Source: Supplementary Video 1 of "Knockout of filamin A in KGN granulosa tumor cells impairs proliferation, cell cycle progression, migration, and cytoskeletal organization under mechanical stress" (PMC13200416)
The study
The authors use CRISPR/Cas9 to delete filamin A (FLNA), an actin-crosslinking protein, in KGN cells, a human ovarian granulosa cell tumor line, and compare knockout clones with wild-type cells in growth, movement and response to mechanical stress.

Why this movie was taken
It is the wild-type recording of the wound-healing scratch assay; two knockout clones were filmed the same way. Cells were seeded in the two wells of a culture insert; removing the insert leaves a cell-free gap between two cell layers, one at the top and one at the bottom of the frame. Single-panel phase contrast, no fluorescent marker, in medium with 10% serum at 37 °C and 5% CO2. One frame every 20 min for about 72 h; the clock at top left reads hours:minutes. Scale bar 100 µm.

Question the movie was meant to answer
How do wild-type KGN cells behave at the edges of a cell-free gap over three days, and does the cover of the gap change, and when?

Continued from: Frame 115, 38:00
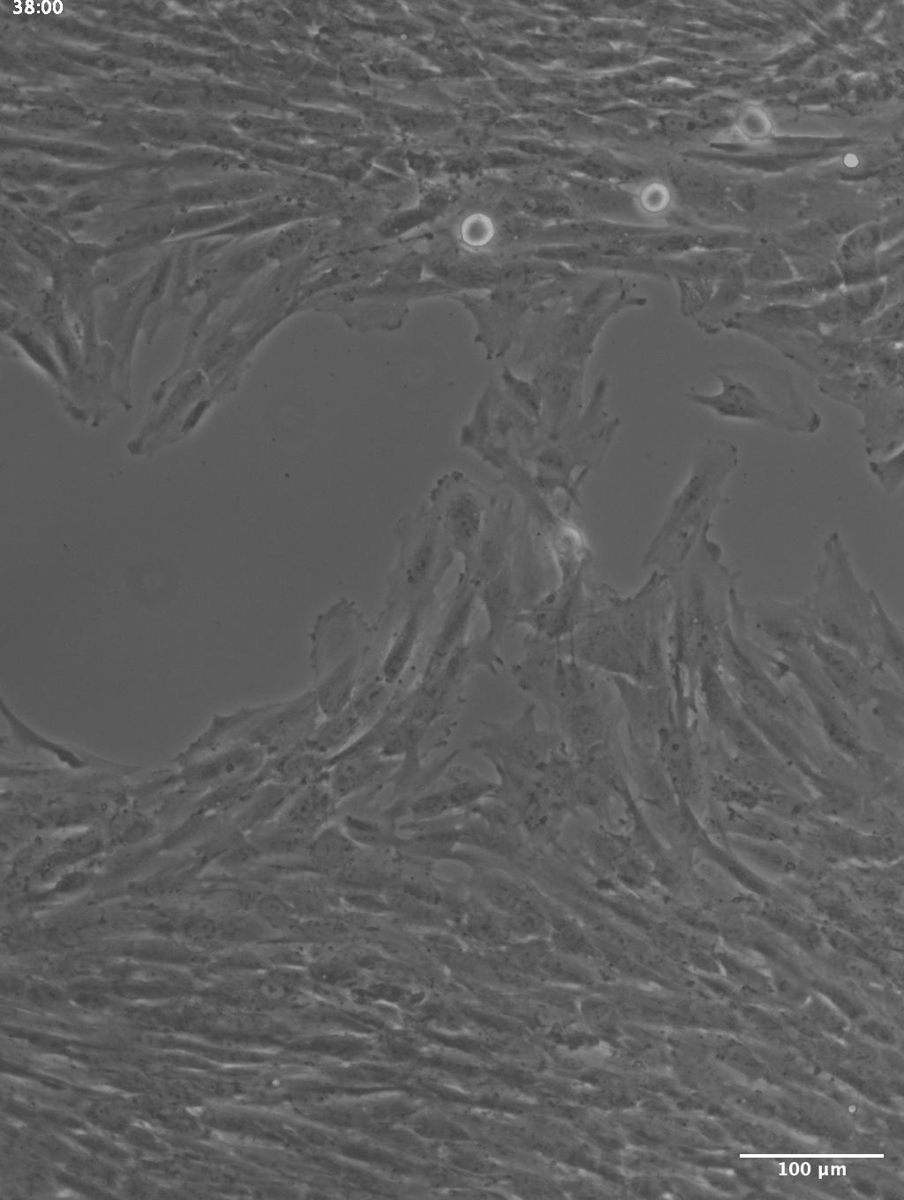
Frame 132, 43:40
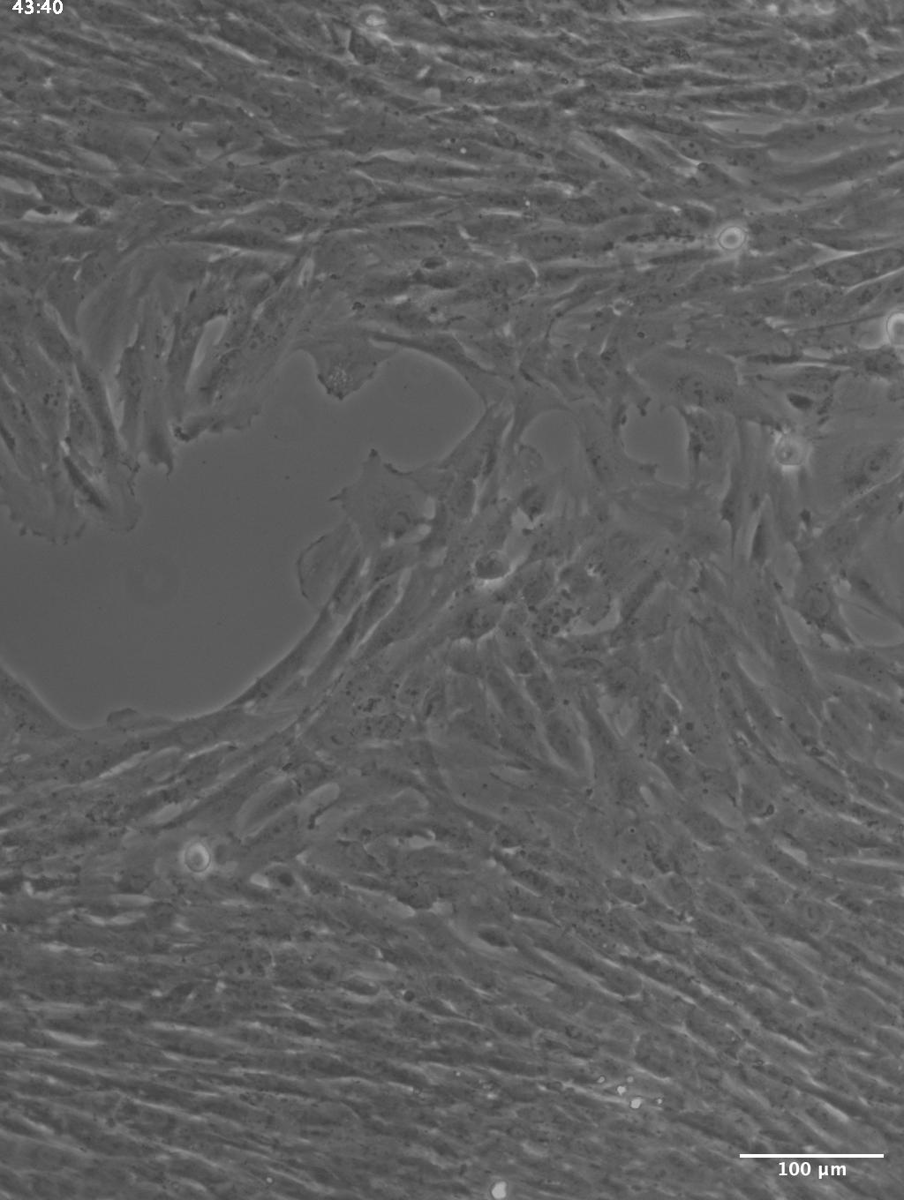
The cells now close the open area beside the second lobe by cross-linking it. Slender leaders meet the opposite sheet, and spreading neighbours then fill the spaces between them. The cell that had peeled off the bridge draws into a spindle and is absorbed by the upper border by about 40:40. The leader group from the notch pauses, then reaches that border between 40:40 and 41:40. By 43:40 only small holes, mostly about 40-60 µm across, remain. Short distances probably let broad lamellae finish quickly once contacts exist.

Beside the first lobe, closure is slower. The wedge's ragged flank becomes a smooth, concave arc of aligned cells, so the relaxation I described there was temporary and tension may have risen again. The wedge tip spreads sideways, and one upper group advances about 75 µm while the neighbouring leader stays stalled.

A rounded upper-sheet cell pinches into a dumbbell at 39:00 and flattens by 40:00, strong evidence of division. The bright body on the bridge stays thick or lobed until 39:40, about four hours from its first rounding and far longer than the other round trips here, so it is not a simple division. It flattens at 40:00, then a cell there is round at 40:20, a pair at 40:40 and flat by 41:40. That hour-long sequence fits division, although whether it is the same cell is unclear.

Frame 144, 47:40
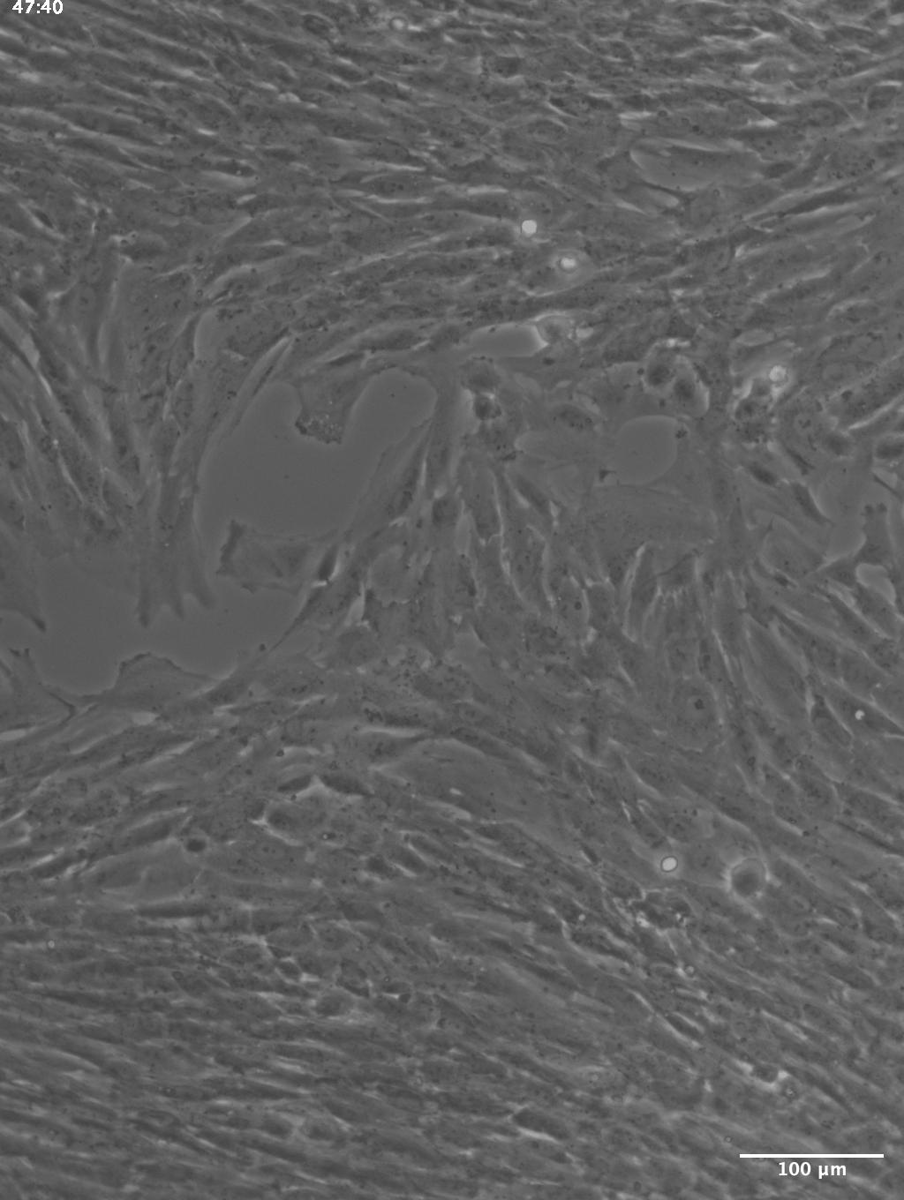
The upper sheet now drives closure beside the first lobe, its early lag reversed. Its group of long leaders advances roughly 65-70 µm, most of it after 46:20, with slender tips now only about 25 µm from the lower margin. The neighbouring leader is no longer stalled: it pushes forward about 60 µm by 45:40 and merges with this group by about 46:20. On the lower margin, the smooth arc breaks into cusps as cells push out broad lamellae, the largest about 45 µm forward, so local actin-driven crawling probably now outweighs pulling along the edge. A ragged wedge cell spreads about 55 µm sideways toward the same leaders, nearly splitting the open area in two. A fan-shaped upper cell nearer the bridge gains only about 40 µm. About 7% of the original gap remains open.

Beside the second lobe, one small hole fills by about 46:20, but another persists and its outline changes, while new spaces appear near the bridge anchor and further along the join. Cells there still pull apart as they rearrange. A cell rounds beside the persistent hole at 47:00 and a pair sits there at 47:40, probably daughters. A small, bright pair in the upper sheet stays rounded from 45:40, so it could be dying or loosely attached.

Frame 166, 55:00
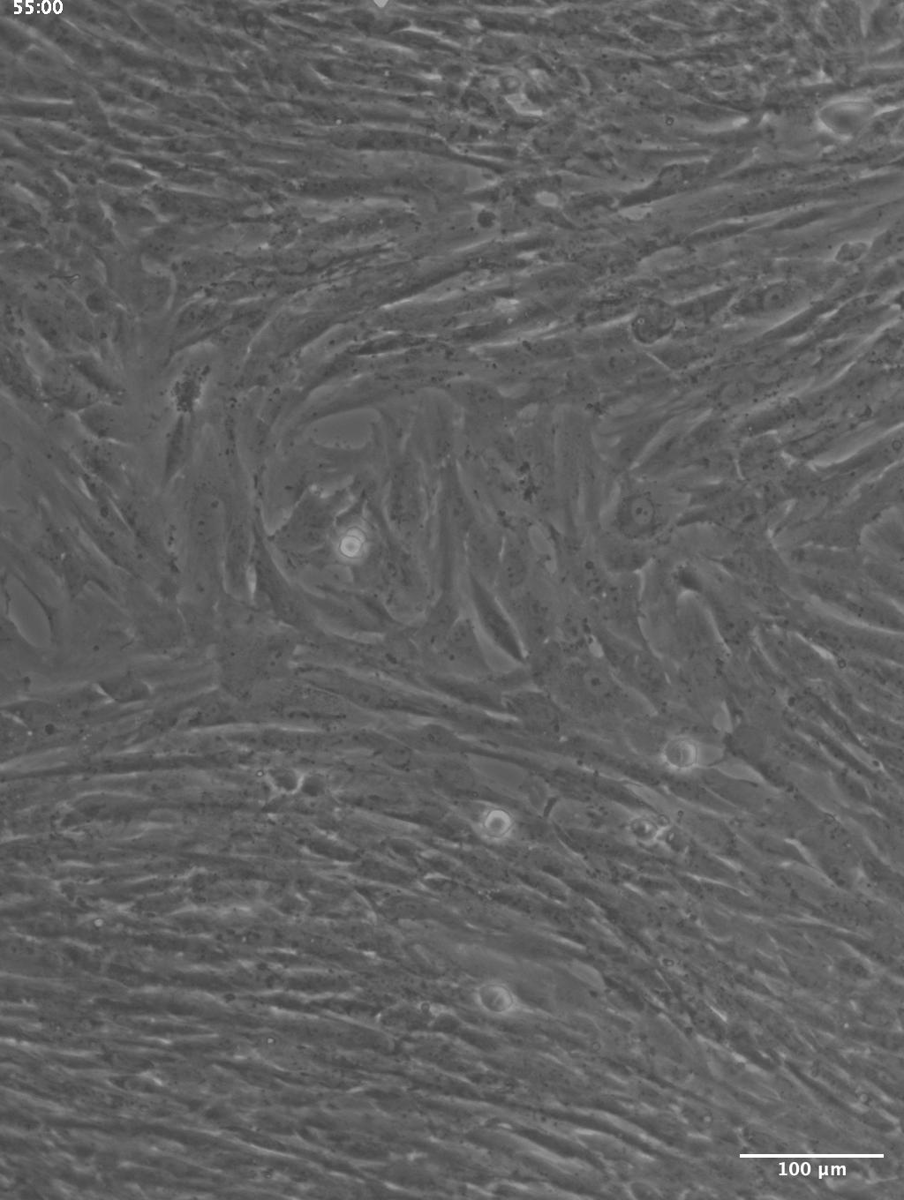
The two sheets have almost finished sealing the gap: only a slit about 50 µm long under the bridge anchor and a pale space of similar size beside the first lobe remain, and the latter could be a very thin lamella. By 49:00 the upper leaders reach the lower margin, completing the split of the open area. The larger pocket between leaders and bridge shrinks from roughly 150 µm across to the slit by 55:00. Its rim is smooth and curved at 50:00, then cells push uneven lamellae inward by 52:40, so local crawling probably dominates over sustained rim contraction.

The persistent hole beside the second lobe fills by 49:00. Cells in the former gap still lie mostly across it, while the flanking sheets keep their original direction, so cover returns before alignment does.

Several cells round up again, including one beside the slit at 55:00, probably for division. The bright pair in the upper sheet dwindles to one body that is gone by 51:20, favouring dying or loosely attached cells.

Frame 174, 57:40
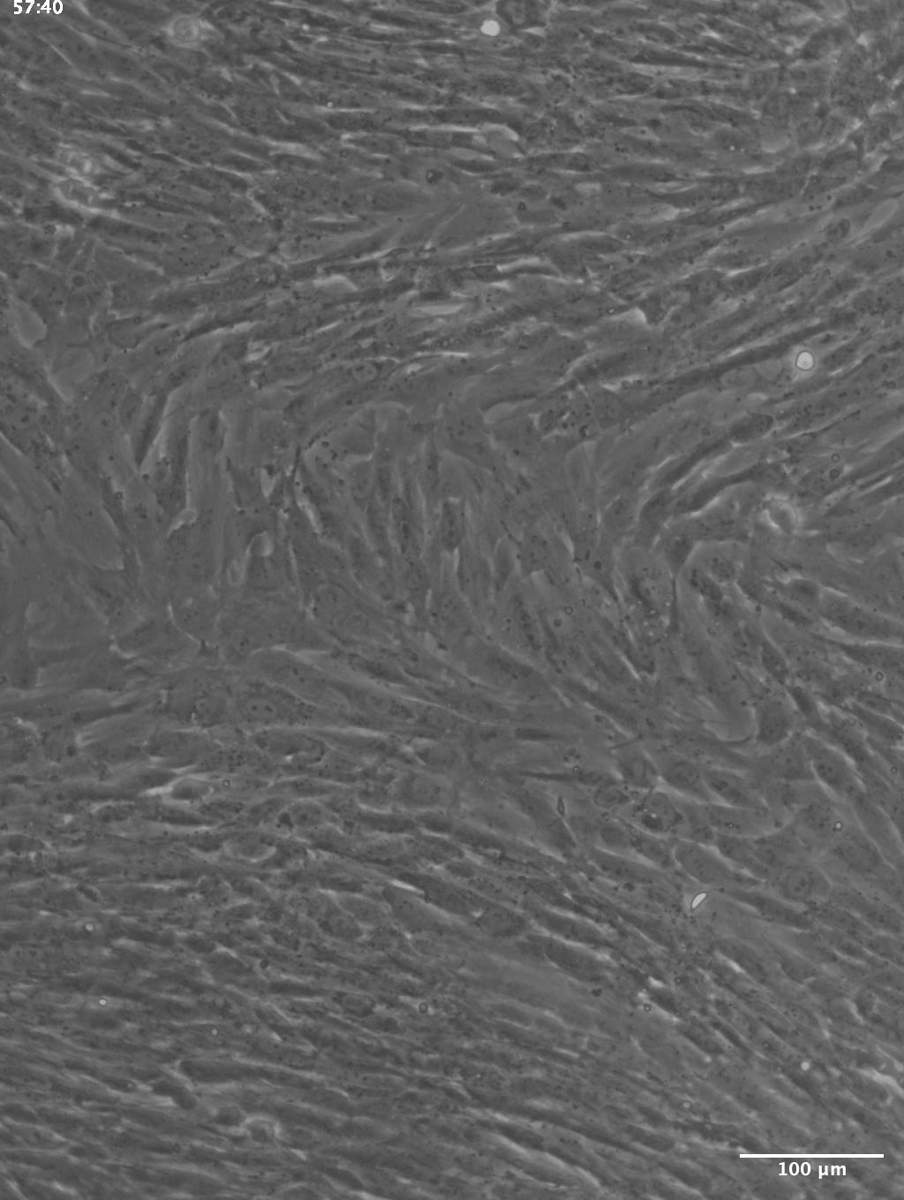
The two sheets now form a continuous layer, so about 57 hours after the border opened the gap has no clear cell-free space left. Neighbouring cells fill the slit under the bridge anchor by 57:40, and the pale space beside the first lobe is no longer distinct, although very thin lamellae could hide tiny openings. The cells that had curved around the last pocket straighten into a packed, parallel group, probably as they spread and align along one another.

Cover still has not restored the original order. Cells in the former gap lie across or oblique to it, bending into the lower sheet and meeting the upper one at a sharp kink on the second-lobe side.

Cells also keep dividing after contact. An upper-sheet cell rounds at 56:20, appears as two bodies at 56:40 and is flattened by 57:20, strong evidence of division. The rounded cell beside the slit flattens by 56:00, which also fits division. A bright, round body in the upper sheet persists from 56:40 to 57:40, so its fate is open.

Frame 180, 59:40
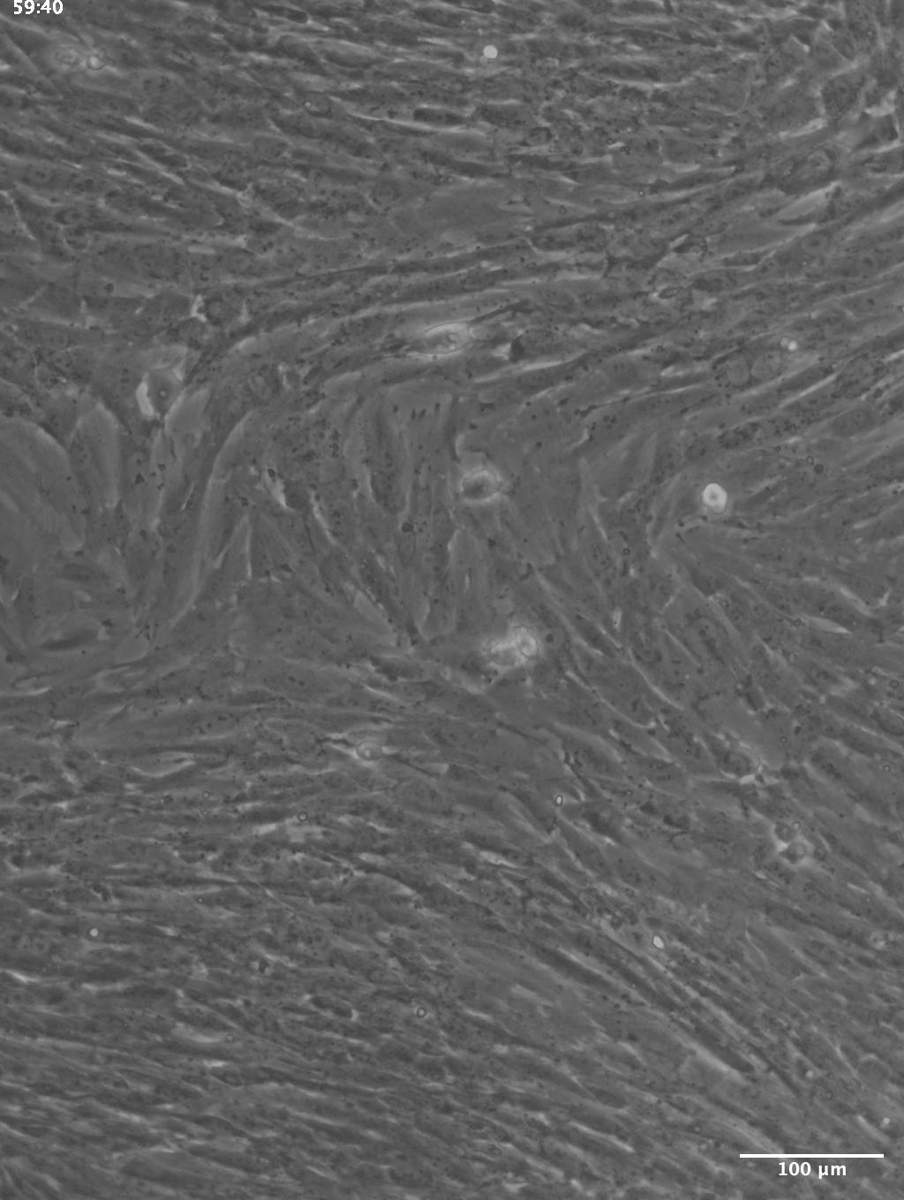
The layer is nearly closed and its cells are realigning within the former gap, but cover is not yet stable. Where the last slit had filled under the bridge anchor, cells part again: a smooth crescent about 75 µm long and 25 µm wide opens from 58:20 to 59:20, with ragged cell edges facing it, and is much reduced by 59:40. No rounded cell borders it, so cells pulling apart as they turn probably expose the dish, unless a very thin lamella remains. Just beside it, part of the sharp kink with the upper sheet softens: long cells now sweep in a continuous arc into cells running along the old border. In other crowded spindle-cell layers, neighbours align by contact, and this is probably happening here. A V-shaped clash of orientations persists elsewhere, so the reordering is local.

Cells continue to round up. One near the lower sheet is spherical at 59:20 and a lobed, blebby body by 59:40, which fits division, though death is possible. Another, rounded at 58:20, is smaller at 58:40 with fragments beside it and no longer distinct by 59:00, leaving respreading daughters or death open. Near the V, a bright cell stays rounded from 58:00 to 59:40, so slow mitosis, dying or loose attachment remain possible. Other cells in the former gap thicken at 59:40, perhaps starting to round.

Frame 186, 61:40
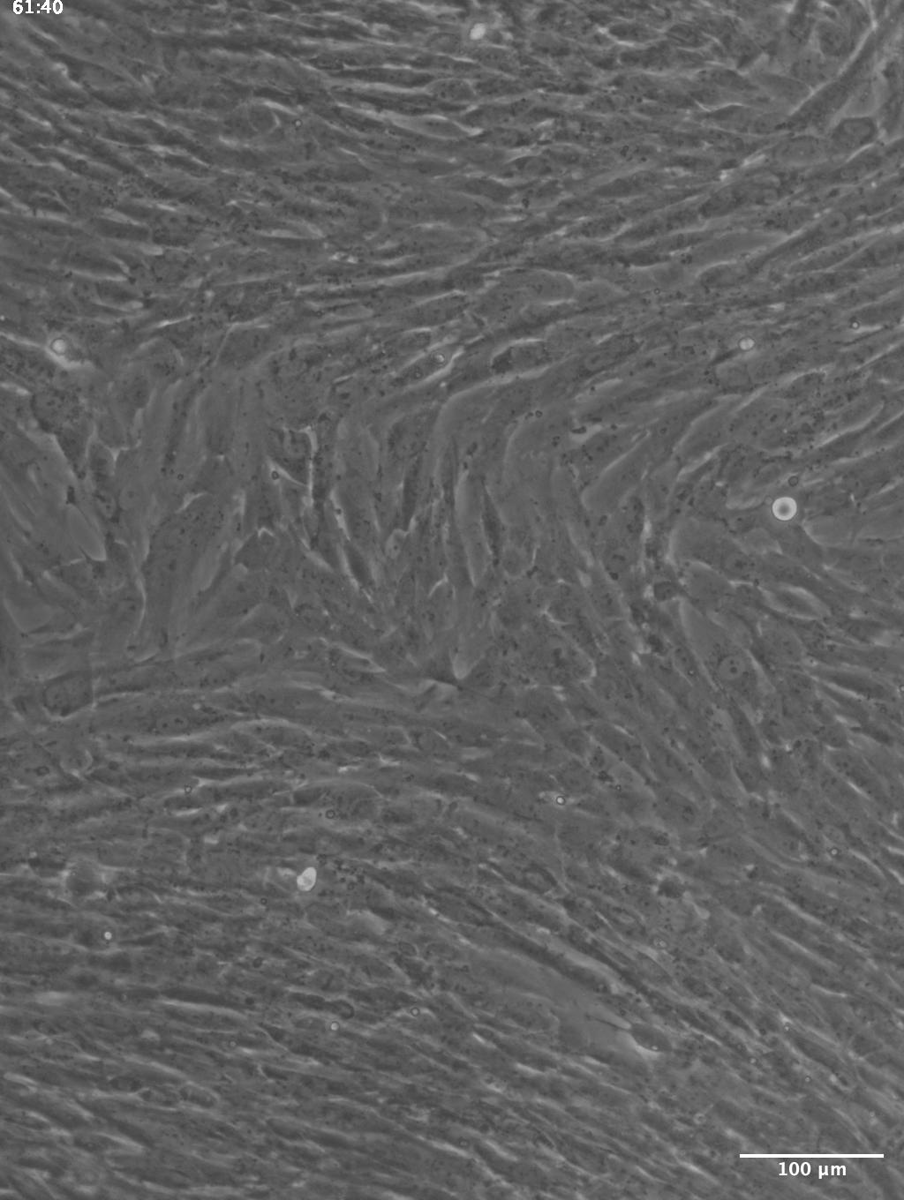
The nearly closed layer keeps turning over: KGN cells divide in place, their neighbours realign, and one rounding cell briefly exposes the dish. On the first-lobe side of the former gap, a cell contracts at 59:40 and is blebby at 60:00, leaving a smooth triangular space beside it, about 50 by 25 µm at 60:20. A granular, ruffled cell spreads into it from the rounding site, and only about half its width remains at 60:40. Cover thus dips while a cell is rounded and recovers as it respreads, although a thin lamella could line the space.

Another cell in the former gap becomes spherical at 60:00, elongates at 60:20 and is flat by 60:40, a typical mitotic round trip. The lobed cell near the lower sheet flattens by 60:00, favouring division over death. A thickened cell above it separates into two low bodies and flattens by 60:20, so it was probably finishing division. In the lower sheet, another cell rounds at 61:20 and respreads by 61:40.

The bright cell near the V stays round but travels about 50 µm, probably riding loosely on the layer or dying there.

Alignment is still fluid. The earlier arc into the upper sheet breaks up into steeper cells, while new arcs form further along, nearer the V. Cells probably keep crawling and turning against neighbours. Abrupt turns persist at the lower sheet, so order remains local.

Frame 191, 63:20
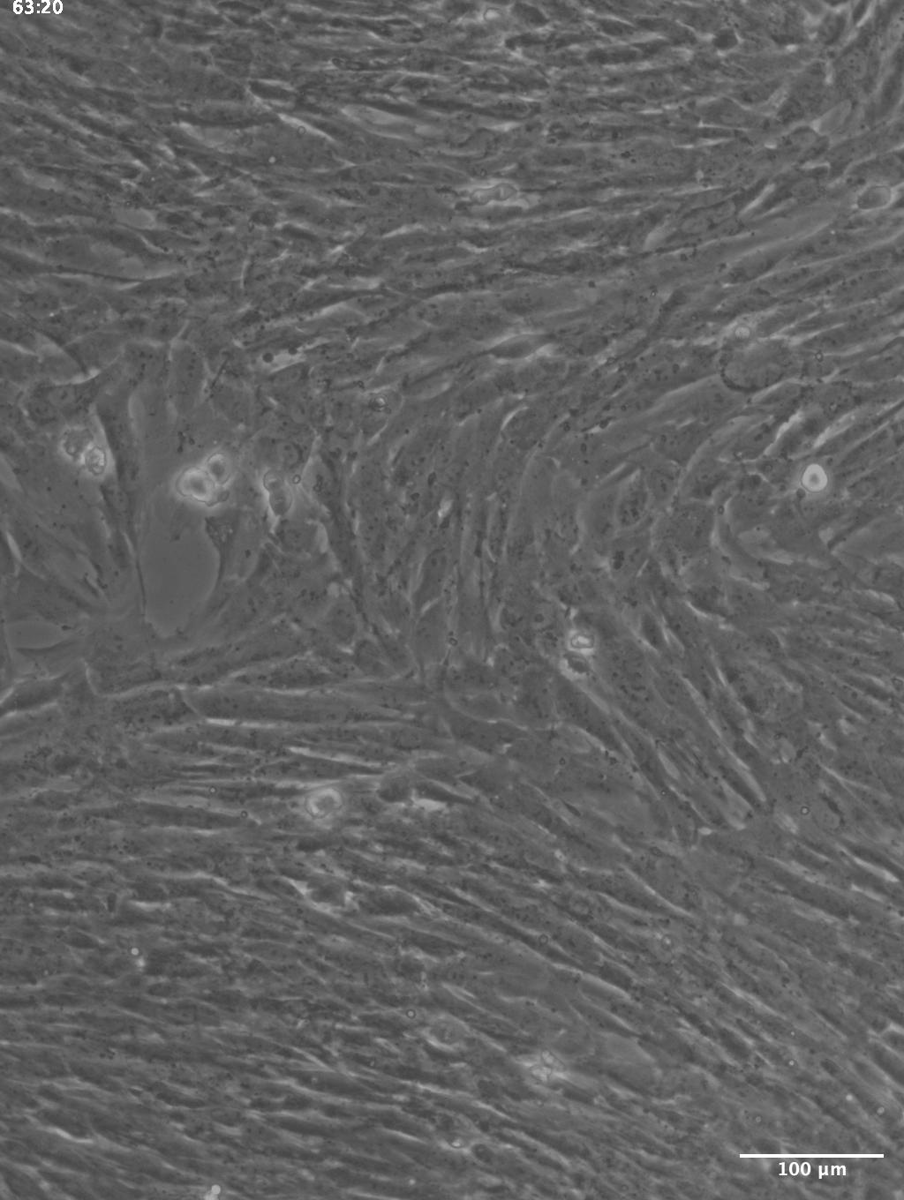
The layer has reopened more widely than in the earlier, smaller lapses, again because a rounding cell withdraws its share of the cover. In the former gap, a broad, flat cell contracts by 62:20 and leaves a smooth space about 55 µm across. It is a sphere at 62:40 and 63:00, then a cluster of lobed bodies at 63:20. In other cells, mitotic entry dismantles integrin adhesions (PMC9106588), and cortical actomyosin then rounds the cell up; the lobes fit blebbing daughters, although their uneven sizes leave abnormal division or death possible. The space lengthens to about 90 µm by 62:40 and is still unfilled at 63:20, so neighbours have not yet spread over it, unless a very thin lamella remains.

Several other cells round up in the former gap and both sheets, including two beside the space that look lobed at 63:20. A lobed cell seen at 62:00 is flat by 62:20, favouring division. Proliferation thus continues after contact, but cover can briefly fall before daughters respread. The bright cell near the V stays round and drifts about 30 µm, weakening slow mitosis as an explanation.

